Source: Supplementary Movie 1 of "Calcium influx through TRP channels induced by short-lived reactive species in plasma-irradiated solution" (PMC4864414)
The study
The authors irradiate a HEPES-buffered saline (HBS, containing 2 mM calcium) with a helium atmospheric-pressure plasma, then add it to cultured 3T3-L1 mouse fibroblasts and follow cytosolic calcium, to learn how cells detect chemically reactive species made by plasma. The cells themselves are not exposed to the plasma.

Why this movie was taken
It is the basic live recording of cells given HBS irradiated for 10 s. Cells are loaded with the calcium indicator fluo-4 AM (brighter when cytosolic calcium rises) and imaged by confocal microscopy, one image every 2 s. Intensity is shown in pseudocolour; no colour key is visible, but the scale appears to run from black/blue (low) through green, yellow and red to white (high). Single panel. The printed clock (h:min:s) runs from -8 s to 15 min 18 s; the plasma-irradiated solution is injected at 0 s. In these experiments HBS with 10% calf serum is the positive control; it is probably added late in this recording, but the time is not stated. Scale bar 50 µm.

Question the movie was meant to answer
Does cytosolic calcium change in the cells after the solution is added, and if so, when, in which cells and with what time course?

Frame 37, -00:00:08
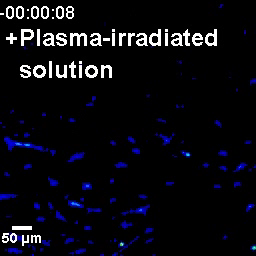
These 3T3-L1 fibroblasts are at rest, holding cytosolic calcium low, typically near 100 nM against 2 mM in the saline outside. In fibroblasts generally, plasma-membrane and ER pumps maintain that roughly 10,000-fold gradient. Opening a channel in the plasma membrane, or releasing ER stores through IP3 receptors, can therefore raise calcium within seconds, and the pumps then bring it back down. The experiment asks whether relatively stable products left in plasma-treated saline, probably including hydrogen peroxide and nitrogen oxyanions, can trigger either route, since the cells never meet the short-lived species in the plasma itself.

For more than a minute, from -1:20 to -0:10, almost every cell stays below the display threshold, with signal in under 1% of the field, as expected for fluo-4 in resting cells. At -0:08, just after the caption announcing the solution, faint cell bodies appear within one frame, mostly in the lower half, and signal reaches about 6% of the field. So many unconnected cells appearing together in 2 s more likely reflects a focus shift as the dish is handled than calcium release, although a mechanically evoked rise is possible. A compact spot near the lower edge was already bright and may be a rounded, damaged or dye-heavy cell. Single-wavelength fluo-4 reports dye amount and cell thickness as well as calcium, so change from the long dark baseline is the meaningful measure.

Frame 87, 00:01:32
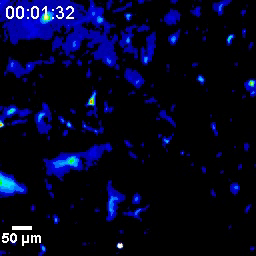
The fibroblasts answer the plasma-treated saline with a delayed calcium rise that starts about 1:18 and strengthens sharply. Around injection the faint signal first spreads to nearly a quarter of the field at -0:04, confined to thick cell bodies, and is almost gone by 0:02, the dark state of the minute before. It appears and disappears within single frames across the field, faster than pumps would be expected to clear calcium, so it is probably a focus jolt. The quiet minute before it and the nearly dark minute after it agree, giving a usable low baseline. From there, a small triangular cell left of centre brightens slowly, a few others join by about 1:16, and by 1:32 many cells exceed threshold, especially at left and upper left, with whole spread cell bodies visible. The compact spot near the lower edge was bright throughout. A pair at the right edge stays bright after the jolt and creeps upward, so it could be damaged cells or very early responders.

The lag argues against a simple mechanical jolt from injection. Probably the stable oxidants must mix in, or gradually modify a channel, before calcium enters. In later work on the same cell line, silencing the redox-sensitive channels TRPA1 and TRPV1 reduced such rises and a TRP blocker abolished them [PMC7297720]; this recording alone cannot separate influx from store release. Uneven mixing or differing cell sensitivity could explain the left-sided bias.

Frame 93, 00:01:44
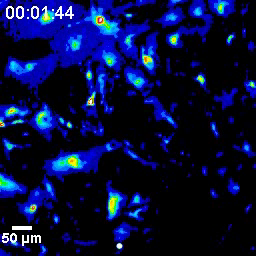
The fibroblasts are now in the steep phase of the response: many raise cytosolic calcium within about 10 s, after more than a minute of little change. The triangular cell climbs until its centre saturates, a cell near the top goes from modest to near-maximal between 1:32 and 1:38, and the upright cell at lower centre rises by 1:38, then nearly levels off. Others start later, such as the lower-left cell that appears around 1:38 and is strongly bright by 1:44. The cell at the left edge and the compact lower spot barely change, which argues against a focus or brightness shift.

Onsets are scattered rather than passing visibly from neighbour to neighbour, so each cell probably crosses its own threshold for channel opening or store release, perhaps amplified by calcium-induced release. Cells at upper right now join, weakening the left-sided bias, though the lower right remains weak. Brighter centres probably reflect thickness around the nucleus. No responding cell has clearly recovered yet.

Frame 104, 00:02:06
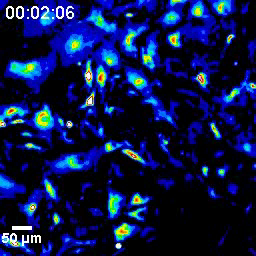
The fibroblast population is now mixed: early responders have begun to lower their calcium while later cells are still climbing. The large elongated cell left of centre fades steadily from its 1:44 level, and the cell in the upper-left corner and the saturated one near the top also decline. Because neighbours brighten meanwhile, including two large spread cells at upper left that peak only around 2:04, focus drift or bleaching cannot easily explain this; pumps returning calcium to the ER and outside are probably starting to outpace its supply.

Time courses differ between cells. One slender cell left of centre jumps to saturation within about 4 s by 1:48, then eases to a still-high level, as expected if a release burst gives way to continued influx, though fluo-4 alone cannot prove that. The lower-centre cell peaks near 1:56 and eases, whereas the oblique spindle near centre and the elongated cells at right rise gradually through 2:06. These right-hand recruits further weaken the left-sided bias, favouring staggered onset over a restricted responding region, though the lower right remains sparse.

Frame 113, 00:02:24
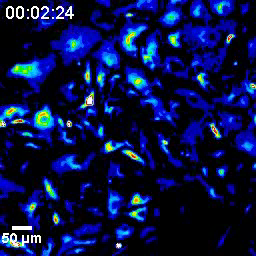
Recovery is now spreading through the population: in many responding fibroblasts calcium removal exceeds supply, while a smaller set is still rising. The cell just above the compact lower spot, past its 1:56 peak, falls from a high to a low level over about 18 s, and the upright lower-centre cell declines more slowly. The slender cell left of centre leaves saturation gradually, whereas its neighbour holds high until about 2:20 and then drops. Probably the plasma-membrane and ER pumps are clearing calcium as release or influx wanes, at a rate set by each cell. The triangular cell stays saturated and the oblique spindle stays high, so supply persists in some cells.

On the right, the short spindle climbs toward saturation and several broad, thin cells emerge faintly, some around a darker oval that may be the nucleus. These weak late responses extend the staggered onset, and argue against bleaching or a global brightness loss as the cause of the declines.

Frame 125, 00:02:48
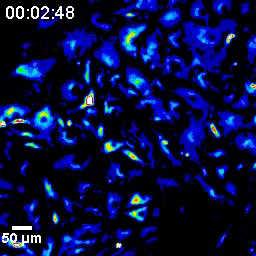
Recovery now dominates in the strong early responders, while a late group of broad, thin fibroblasts is still raising calcium slowly. Clearance rates differ: one compact cell at upper right drops from a high level to a low one within about 8 s, whereas the cell below it takes the whole interval to fade. The two large spread cells at upper left also decline gradually. Pumps probably face little remaining supply in the fast cell, but continued influx or release in the slower ones.

Many recovering cells level off dimly rather than vanishing. Signal still covers about a third of the field, against about 1% or less in the first minute after injection, so calcium probably stays above rest through residual influx, although a small change of focal plane could add to this. The triangular cell remains saturated, and the crescent-shaped cell near the top and the lower-centre pair hold high, so their supply still roughly balances removal.

Right of centre, two broad cells brighten progressively, especially centrally. Their modest signal may reflect weaker calcium entry or simply a thin, lightly loaded cell. Rises and falls in the same region again argue against focus drift.

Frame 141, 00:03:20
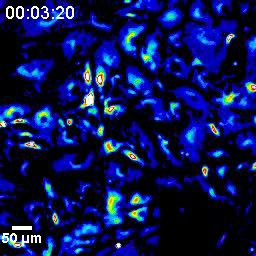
The fibroblasts have entered a new round of calcium rises, so recovery at 2:48 was not the end of the response. Until about 3:10 most change little: the spread cell at upper left keeps easing down, while a spindle at left and a small cell nearby climb toward saturation. Then a scattered subset fires within about 10 s. The dim cell beside the slender one left of centre reaches saturation between 3:10 and 3:14, and the slender cell follows by 3:20, as does another just below. The upright lower-centre cell and two at right also brighten sharply.

The upright cell, and probably the slender pair, had already risen and fallen, suggesting repeated transients: stores probably refill, then release again through IP3 receptors, or influx is renewed. The clustered firing left of centre could involve local signalling, such as released ATP, but distant cells fire too, so independent timing remains possible. The triangular cell stays saturated, hiding any oscillation, while many neighbours stay dim, arguing against a focus shift.

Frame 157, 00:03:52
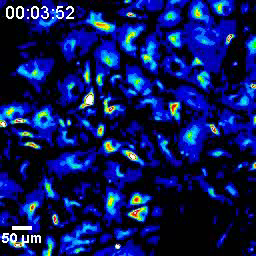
The fibroblasts complete a second round of calcium rises that is shared by much of the population, though individual cells are staggered within it. Signal peaks around 3:44 over about half the field, against about a third in the first round, because many early responders fire again and new cells join. Second peaks mostly fall between 3:22 and 3:50, about 95 s after the first in cells that fired twice. Cells that started together and oscillate at similar rates could stay grouped like this; a renewed shared stimulus, such as further mixing or released ATP, is also possible.

The slender pair left of centre stays at or near saturation until about 3:30, then falls to a moderate level by 3:52. The upright lower-centre cell peaks near 3:26 and eases. The elongated cell near the top jumps from dim to high between 3:36 and 3:42, whereas a lower-left cell climbs gradually from 3:30. These transients last tens of seconds, as expected if release or influx shuts off, perhaps through channel inactivation or store depletion, and pumps take over.

The broad cell above the lower-left one brightens first along a curve beside its darker, probably nuclear, oval, then more widely, peaking near 3:42–3:46. That could mean perinuclear ER release, but greater thickness there could also produce it. No spreading wavefront is visible. The triangular cell remains saturated, so its calcium load appears sustained.

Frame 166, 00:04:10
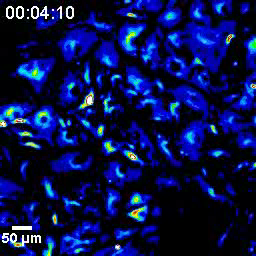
The fibroblasts are now in a clearing phase: calcium removal outpaces supply in most cells that fired in the second round, and almost no strong new rises begin. The lower-left cell that had been climbing falls from a near-maximal core to a dim level by about 4:08, and the elongated cell near the top drops just as far. The upright lower-centre cell and two cells at upper right decline more gradually. Pumps are probably refilling the ER and exporting calcium after release has shut off, which could prepare these cells to fire again.

The ring-shaped cell at left, the crescent-shaped cell near the top and the spread cell at upper left hold steady or brighten slightly, so bleaching or focus drift is unlikely to explain the declines. The triangular cell remains saturated, consistent with persistent influx or impaired removal. In the broad lower-left cell, the curve beside the probable nucleus persists faintly as the whole cell dims, favouring thickness over local perinuclear release.

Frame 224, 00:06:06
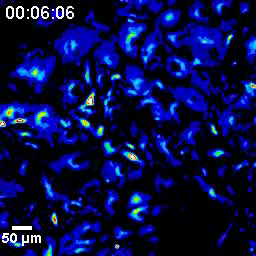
The fibroblasts have settled from two rounds of rises into a plateau. The last clearing is quick: a short curved cell and a broad cell right of centre drop mostly by 4:30, then change little. From about 4:40 to 6:06 signal covers a steady 36–38% of the field. No synchronous third round appears, and most cells stay dimly visible, well above the nearly dark minute after injection, which favours a low residual influx balanced by pumps; slow focus change could contribute. The oxidant signal may be fading, or its channels desensitising: in the same cell line, plasma-treated saline blunts later responses to TRPA1 and TRPV1 agonists [PMC7297720].

Within the level average, cells drift both ways. The triangular cell's saturated core contracts, so its load may finally be easing, and the lower-centre pair declines slightly. Small cells below the triangular one and at lower left instead rise gradually from about 4:40, and the broad cell at the left edge strengthens slightly. These opposite trends show that some cells can still raise calcium, and argue against bleaching as the main influence.

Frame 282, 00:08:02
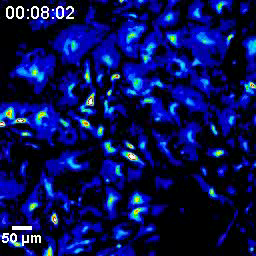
The fibroblasts' plateau creeps upward across the population: signal extends from about 38% of the field at 6:06 to about 45% at 8:02. The oblique spindle's saturated core enlarges, while the elongated cell left of the lower-centre pair brightens steadily. Influx through plasma-membrane channels, perhaps TRP or store-operated ones, probably slightly exceeds pump export in these cells. Thin processes and broad cell margins also become more visible, so slight focus drift could contribute to the general creep.

A few cells still respond independently. The lower-left cell that fired in both earlier rounds strengthens slowly, then rises sharply between 7:42 and 8:02, revealing its spread body, while its neighbours hardly change. The cell at the right edge flares by about 6:56 and is back down by 7:24, as it did near 3:14, consistent with release or entry followed by clearance; it is therefore living and excitable, not simply a damaged, dye-heavy cell.

The compact lower spot, shrinking for some minutes, loses its saturated core around 6:50–7:04 and keeps fading; if it is a damaged cell, it may be losing dye or shifting out of focus.

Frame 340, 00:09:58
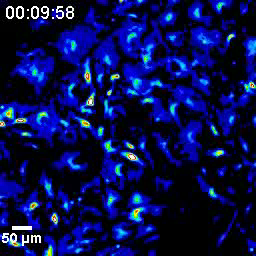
Most fibroblasts hold their calcium plateau, which eases slightly, but a few still fire repeatedly. A small lower-left cell peaks near 8:15–8:25, falls through 9:20 and climbs again by 9:58. The right-edge cell that flared around 7:00 flares again near 9:20 and is down by about 9:40, roughly 140 s later. Probably the ER refills between events, supported by residual influx, until it can release again; calcium entry alone could also fluctuate.

Other cells that had fired before also return. The cell just above the compact lower spot, a strong responder near 1:56 that took little part in the second round, rises from about 8:40, peaks near 9:24 and subsides, while the slender cell at left, which had peaked near 3:18, peaks at a similar time. Distant neighbours stay level, arguing against a shared wave.

The slender cell above the triangular one climbs instead, whereas the triangular cell's and oblique spindle's saturated cores shrink slightly. Broad cell margins also dim, so the earlier upward creep has not continued, although slight focus drift could contribute.

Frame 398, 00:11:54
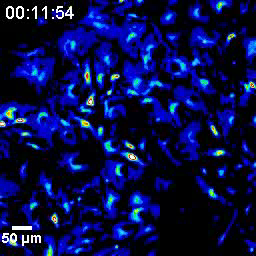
Single fibroblasts keep firing on top of a slowly easing plateau, each on its own schedule. A small cell near the top rises by 10:18, peaks near 10:36 and falls back by 11:34. The cell just above the compact lower spot rises again from about 10:40, peaks near 11:30 and is down by 11:54, about two minutes after its previous peak. The right-edge cell flares again at 11:20, also two minutes after its last. A cell right of centre that fired in both early rounds rises within about 8 s to 11:22, peaks near 11:30 and is mostly cleared by 11:54. Several peaks fall close together, but over the whole plateau the flares are no more clustered than chance would give, so stores or channels probably open cell by cell, and pumps then restore calcium.

The small lower-left cell dims after about 10:20 and shows no third peak near 11:34, so its spacing is not regular. The broad cell near the top that fired in both early rounds begins another, weaker rise from about 11:14. A slender cell at right climbs and stays high. The triangular cell and oblique spindle remain saturated at their cores. No population-wide rise occurs, so there is no sign yet of a serum response.

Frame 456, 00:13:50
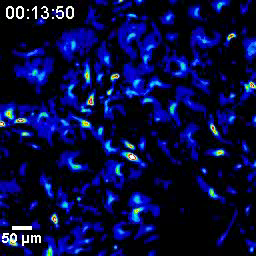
Single-cell firing continues at low frequency while most fibroblasts drift slowly downward on their plateau, signal falling from about 40% to 35% of the field, so calcium removal now slightly exceeds supply. The cell right of centre that flared near 11:30 keeps clearing, down to a faint level by 13:50. A small cell just above it peaks near 12:06 and is mostly down by 12:52. The lower-left cell seen firing earlier rises again, peaks around 12:38 and fades, about 150 s after its previous peak, so it repeats without a fixed period. These staggered events probably reflect brief ER release or channel opening followed by pumping, rather than a shared signal.

The broad cell near the top that brightened late peaks near 12:04 and loses most of its signal, a third, weaker transient. Broad margins thin elsewhere too, so bleaching or slight focus drift may contribute to the general decline. The oblique spindle stays saturated and the slender cell at right edges higher, however, so influx persists there, while the triangular cell's saturated core shrinks, suggesting partial relief of its load. The population still shows no coordinated rise that would mark serum addition.

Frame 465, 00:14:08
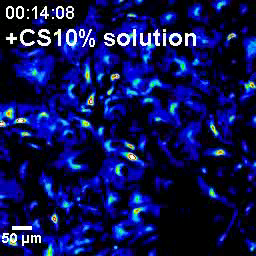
Serum is announced at 13:58, and by 14:08 the fibroblasts show no strong calcium response, only a weak, broad brightening. In fibroblasts generally, serum lipids such as lysophosphatidic acid act through G-protein-coupled receptors and phospholipase C to make IP3, which empties ER stores within seconds to tens of seconds, so this may still be the lag.

From 13:58 to 14:04 many cell cores brighten abruptly while broad, thin margins fade, and the cell right of centre goes from faint to near-saturated within 2 s. By 14:08 most cores are almost back. Such a synchronous reversal, with the oblique spindle dimming as others brighten, looks more like a focus jolt from adding liquid than release followed by pumping. The cells that brighten most are largely those that appeared most strongly around the first injection, which supports the same optical cause for both.

After the jolt the margins do more than recover: by 14:08 signal covers about 46% of the field, against 35% before serum. This could be a weak early rise, for example through influx, or a slightly different resting focus or fluorescence from the serum itself. The right-edge cell flares by 13:56, before serum, so that event belongs to its own intermittent firing.

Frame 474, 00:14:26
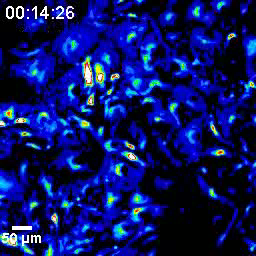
The first fibroblasts now answer the serum with a steep calcium rise, about 26 s after it was announced, so the absence of a strong response at 14:08 was indeed lag. The faint broad brightening continues until about 14:16, reaching roughly half the field, and then holds level through 14:22. The slender cell above the triangular one starts to rise at 14:24 and saturates along much of its body by 14:26, while the dim cell beside it jumps to near-maximal in those last 2 s. Such speed suggests regenerative ER release: serum lipids probably raise IP3 until its receptors open, and released calcium opens more.

These two are probably the slender pair that fired together around 3:20, so they may share sensitivity, or be coupled by gap junctions or ATP.

At lower left, the broad edge cell, a small cell and others near the lower edge strengthen too. The oblique spindle and most right-hand cells barely change, arguing against another focus jolt. Two cells firing could still be chance, but several rising together favours an early, staggered serum response.

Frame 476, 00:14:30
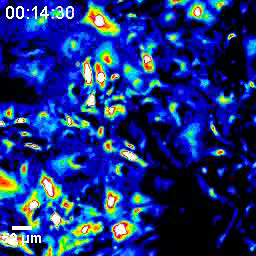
The serum response now breaks out across the left and lower fibroblasts, so the two cells that fired at 14:26 were its leading edge, not chance. The large spread cell near the top goes from barely visible to near-maximal within 2 s and saturates at its core by 14:30. The broad left-edge cell and a cell near the lower edge also jump by 14:28, and several lower-left cells follow by 14:30, their spread bodies filling with signal.

Many cells rise within 4 s, each more steeply than most did in the plasma-saline response, as expected if serum agonists act directly on receptors to make IP3 and ER release then amplifies itself. Such large rises suggest that stores remain releasable after 14 min of oxidant exposure, although rapid influx could contribute.

The oblique spindle's saturated area now enlarges too, but most right-hand cells hardly change, arguing against a focus jump. Serum may reach them later, or they may be less sensitive.

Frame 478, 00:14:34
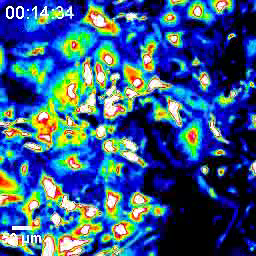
The serum response becomes nearly population-wide: within 4 s, calcium rises across the left, top and centre, and now in many right-hand fibroblasts too. My suggestion at 14:30 that right-hand cells may be less sensitive now looks wrong for most of them; they mainly started 2–4 s later, from small differences in serum arrival or in reaching the release threshold.

The broad cell below and left of the slender pair first brightens along its curve by 14:32, then fills its whole body and saturates at the core by 14:34. A flat cell below it stays dim at 14:32, then jumps, outlining a darker, probably nuclear, oval. Such steps suggest regenerative ER release through IP3 receptors, strongest or simply thickest near the nucleus. The broad cell right of centre climbs more steadily.

The earliest responders stay high, so pumps have not yet caught up. The small upper-right spot hardly changes, arguing against refocusing. Lower right remains dark, perhaps having few well-loaded cells.

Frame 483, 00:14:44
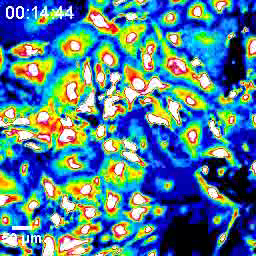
Recruitment to the serum response nears completion: most remaining quiet fibroblasts release or admit calcium between 14:36 and 14:40, and few new rises follow. The long curved cell at lower right brightens first in its upper half and middle, then along its lower end by 14:36, and saturates centrally by 14:38, when the slender cell touching its tip also fires. That order could reflect an internal calcium wave and coupling to the neighbour, but separate cells fire at the same time, so serum acting on each is enough.

My 14:34 suggestion of few well-loaded cells at lower right was partly wrong: some were loaded but low in calcium. Several had shown little or no response to the plasma-treated saline, so serum signalling reaches cells the oxidants barely engaged. The nearby compact spots stay constant, arguing against refocusing.

Most responders remain high, but the broad left-edge cell and a lower-left spindle ease slightly, probably as pumps begin to outpace release. A very flat upper-right cell responds only weakly, perhaps because it is thin.

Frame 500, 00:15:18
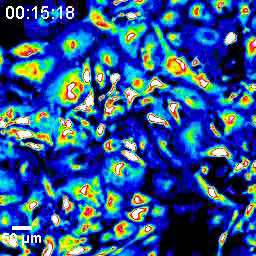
The fibroblasts now clear the serum-evoked calcium, with removal outpacing supply in most cells by 15:18. The cell above the long curved one falls from a saturated core to a low level by about 15:12, while the upper-left cells decline more gradually. IP3-driven release is probably ending as receptors inactivate or stores run down, leaving pumps to restore calcium. The triangular and long curved cells keep saturated cores, so continued influx or slower removal is likely there.

A last few cells still join: some right-edge fibroblasts rise by 14:50–14:56, and a small upper-right cell saturates by about 15:00 and stays high. These late rises argue against bleaching or focus drift causing the general decline.

The flat upper-right cell changes from centre-bright to a ring around a dark oval, so thickness alone is a poor explanation. Calcium may have filled the nucleus at the peak and then drained, leaving perinuclear signal, perhaps from dye in organelles. The movie ends before full recovery.

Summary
Resting fibroblasts hold cytosolic calcium low with pumps, and rises occur when plasma-membrane influx or ER release outpaces removal. From -1:20 to -0:10 almost no cell gives visible fluo-4 signal. Around injection, cell bodies appear and vanish between -0:08 and 0:02, probably a focus jolt, and the field is nearly dark again for over a minute. Scattered cells brighten by 1:16, and many climb steeply between 1:32 and 1:54. Recovery begins by 2:06 and dominates the early responders by 2:48, while some cells stay high. A second, larger round follows: most cells rise around 3:10–3:30, about 95 s after their first peak, signal covers about half the field at 3:44 against a third before, and most clears by 4:30. The population then holds a dim plateau, creeping up to about 8:00 and slowly down afterwards, with isolated cells still firing; influx probably balances pumping.

Calf serum is announced at 13:58. After a second focus-like jolt and a weak broad brightening, cells rise steeply from 14:24, most of them by 14:40. Serum lipids probably act through receptors and IP3. By 15:18 many cells are declining but remain well above their 14:08 level.

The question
Yes: cytosolic calcium rises in most but not all fibroblasts after plasma-treated saline. Of about 120 cell-sized sites that serum lights up, roughly four fifths had brightened at least faintly in the first four minutes and about half clearly; later work on these cells reports 50–70% [PMC7297720]. The response begins after about 1:18, staggered between cells, partly recovers by 2:48, recurs as a shared second round and gives way to a low plateau with sporadic transients. The plateau stands above the dark minutes before and after injection. Serum shows that additional cells were loaded and able to respond.

The movie answers this partly. The time course is clear, but pseudocolour gives only a ranked scale, slow focus drift could add to the plateau, and there is no unirradiated-saline control here. It cannot separate influx from store release either; later work supports influx through TRPA1 and TRPV1 [PMC7297720].

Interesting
First, the plasma-saline response starts late and then recurs as a grouped second round. Oxidants may need time to modify channels; cells that start together may then oscillate at similar rates, or a renewed stimulus such as mixing or released ATP may drive both. The two rounds are clear, the cause a guess. Perfusion with a tracer dye, then calcium-free saline, TRP and IP3-receptor blockers or an ATP scavenger, would test it.

Second, a few cells fire repeatedly on the plateau, such as the right-edge one near 7:00, 9:20, 11:20 and 13:56, while the triangular cell stays saturated at its core for minutes. This could mean store refilling in the former and sustained entry or impaired pumping in the latter. I am confident of repetition at roughly 2–2.5 min, but not of a fixed period, and flares in different cells look independent. Ratiometric cytosolic and ER indicators, with store-operated channel or SERCA inhibitors, would help.

Third, the flat upper-right cell changes from centre-bright near its serum peak to a ring at 15:18. Nuclear calcium may have risen and fallen, leaving perinuclear signal. Confidence is low: it is one cell, and focus or organelle dye could contribute. Separate nuclear and cytosolic sensors would tell.

